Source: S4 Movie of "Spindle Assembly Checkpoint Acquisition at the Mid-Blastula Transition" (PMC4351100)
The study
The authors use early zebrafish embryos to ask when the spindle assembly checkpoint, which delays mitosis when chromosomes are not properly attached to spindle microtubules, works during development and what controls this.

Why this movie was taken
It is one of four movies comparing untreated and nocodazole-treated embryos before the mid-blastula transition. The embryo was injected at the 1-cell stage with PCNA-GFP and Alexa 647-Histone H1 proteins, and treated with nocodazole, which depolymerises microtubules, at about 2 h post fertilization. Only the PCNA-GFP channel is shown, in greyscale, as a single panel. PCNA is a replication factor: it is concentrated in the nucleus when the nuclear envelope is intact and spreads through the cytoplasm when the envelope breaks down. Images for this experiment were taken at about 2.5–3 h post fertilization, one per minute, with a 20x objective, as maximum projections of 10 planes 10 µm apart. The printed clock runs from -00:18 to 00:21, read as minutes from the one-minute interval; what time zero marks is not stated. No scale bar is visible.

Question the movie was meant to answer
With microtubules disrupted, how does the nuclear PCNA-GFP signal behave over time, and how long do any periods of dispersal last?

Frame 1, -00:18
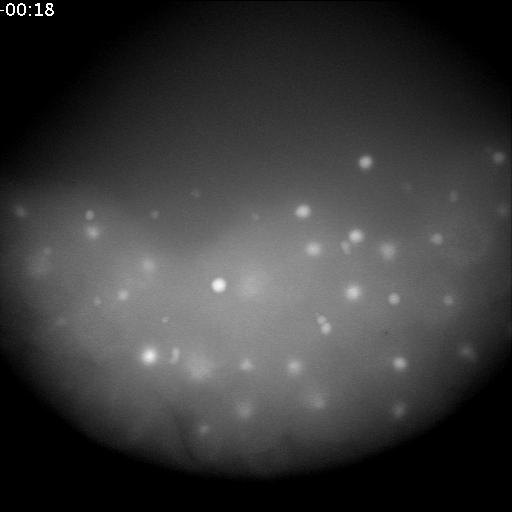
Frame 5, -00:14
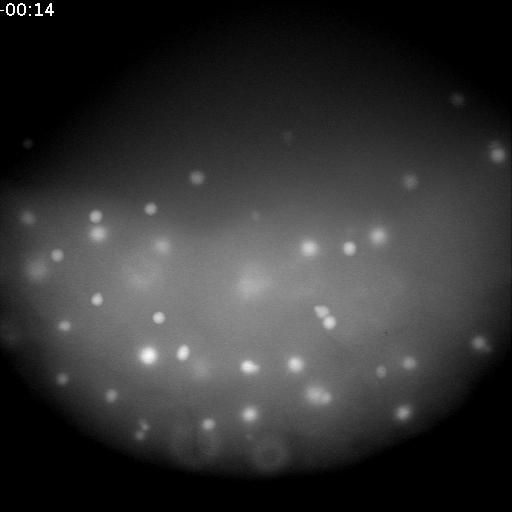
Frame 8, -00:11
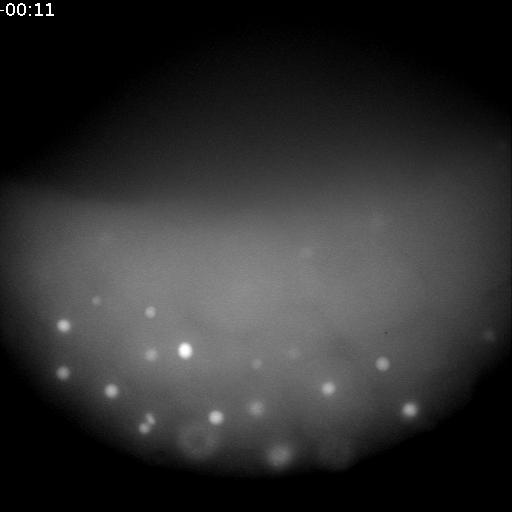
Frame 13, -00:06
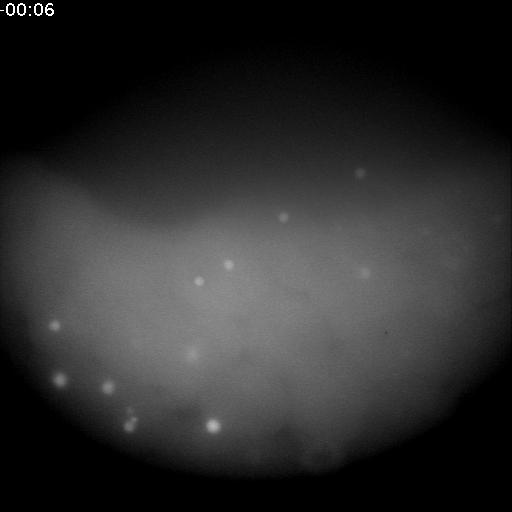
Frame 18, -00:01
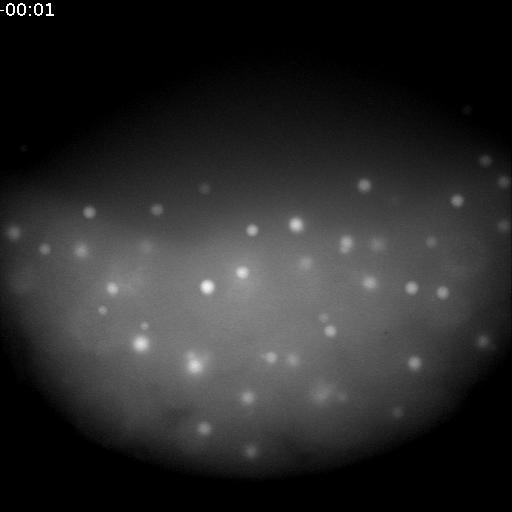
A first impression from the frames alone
Nuclear number stays level through two rounds of envelope breakdown and re-formation. Seen: comparable numbers of PCNA-GFP bodies are present at the start, at frame 23 and at the end, without doubling, although a new generation formed after each dispersal. Cleaving embryos should approach doubling per mitosis. Inference: envelope and replication cycles are uncoupled from chromosome segregation, so ploidy probably rises. It also shows nocodazole acted even though mitosis was hardly prolonged.

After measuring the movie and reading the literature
Nuclei re-form without multiplying in nocodazole
In one zebrafish embryo without microtubules, roughly 45 visible nuclei lose and regain their envelopes without becoming twice as many, whereas nuclei in one untreated embryo multiply about 1.6- to 1.85-fold in one round; this is what the paper's own text implies when it says chromosomes could not separate.

Not testable here: whether ploidy rises. The movies hold no DNA stain, EdU or second nocodazole embryo. The nearest proxy, histone H1 per tracked nucleus, is flat (median ratios 1.00 and 0.98), which does not support a rise; but it is a poor gauge, because in the untreated embryo it falls to about two thirds per nucleus while its sum rises only 10%. The injected histone appears to be shared out rather than to follow DNA.

What is seen holds. Early zebrafish nuclei normally double about every quarter of an hour. In the one nocodazole embryo, interior PCNA peaks were 48, 47 and 41 in three successive interphases, with deep troughs between; H1, which stays visible through mitosis, gave 47, 44 and 40. The same detector on the untreated embryo found 88 then 163 PCNA nuclei, and 81 then 129 by H1, although stricter H1 thresholds miss its dimmer second generation. Treated counts drift down about 15%, so 'no doubling' is safer than 'level'.

Tracking agrees. Only 4 H1 tracks start inside the treated field, against 115 in the untreated one. None of the 4 is a clear division: one is a pair at different depths, already present earlier, two are existing nuclei that moved or dimmed, and one is a faint companion body where a fragment cannot be excluded. H1 crowding does not rise either (0.42, 0.52, 0.46 neighbours, against 0.79 to 1.41 untreated). 'Two rounds' fits most tracked nuclei only: 24 of 39 complete both, 6 more are in the second, and 9 show one or none.

The explanation is ordinary. Without spindles sister chromosomes cannot part; without a checkpoint the cycle runs on; one unsegregated set is re-wrapped as one nucleus. The paper states that treated cells could not separate chromosomes or complete cytokinesis while PCNA continued to enter and leave nuclei, and Fig 1 shows it. It plots no nocodazole count and its text matched no search for ploidy. The nearest other paper I opened reports the same cycling in ascidian and amphioxus embryos and groups zebrafish with them.

That nocodazole acted despite barely longer mitosis is supported by the failed multiplication. Spindle loss, chromatids and membranes were not imaged. What is left as new is a number from one embryo, not new biology; interest is low.

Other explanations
1. Doubling hidden by depth or overlap. About 4%. For: projection, defocused bodies, pairs that cross, one faint companion body. Against: same optics and detector show x1.6-1.85 in the untreated embryo; H1 crowding does not rise.
2. Doubling offset by nuclei leaving or dying. About 2%. For: counts fall 15%, 7 interior track ends. Against: only 4 interior starts, none a clear division.
3. Only PCNA shuttles, no mitosis. About 3%. For: no envelope marker. Against: cyclic H1 compaction (median spot area about 108 to 77 to 114 px) and the authors' staging in Fig 1.
4. No re-replication, ploidy constant (rival to the ploidy inference only). About 15%. For: flat H1 per nucleus. Against: H1 pool limiting; PCNA re-enters nuclei.
5. Display, repeated frames or drift. Under 1%. No two consecutive frames are identical (minimum mean difference 1.74 in S4, 1.21 in S3); at most 45 saturated pixels per frame; whole-field shifts of 3-4 px.

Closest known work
PMC4351100 (source, opened): same embryo, states failed segregation with continuing PCNA cycles; no counts. Cites older Xenopus work on continuing contraction waves and MPF cycles without microtubules.
PMC7290841 (opened in passages; nearest other paper): in Ciona and amphioxus nocodazole blocks cytokinesis while 'nuclei ... continued to cycle' through envelope breakdown and re-formation; groups zebrafish and Xenopus with them. Different species; a search for DNA content, number of nuclei and ploidy returned no measurement of either. Left as new: only a number (no doubling in one treated zebrafish embryo), not a new phenomenon.
PMC5374399 (abstract only): live ploidy in Drosophila embryos, rising by nuclear fusion; different mechanism.
Ikegami et al. 1997 (zebrafish nocodazole, cited in PMC7290841) was not found and not read.

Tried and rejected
PCNA count alone: a mitotic wave means some nuclei are always dispersed, so H1 was used as the fuller count.
First tracking broke at frames 13-14, where the field shifts 3-4 px; redone with local drift correction.
Number of full-length tracks as proof of no division: rejected, since the dividing untreated embryo also has 27; track starts used instead.
H1 integral as ploidy gauge: rejected, since it falls per nucleus in the untreated embryo.
Low-threshold whole-field counts: include rings and edge texture.
H1 threshold 14 in the untreated embryo went the wrong way (62 to 39) because second-cycle nuclei are dim; not used for the control ratio. At threshold 10 the H1 control also rises only 72 to 90.

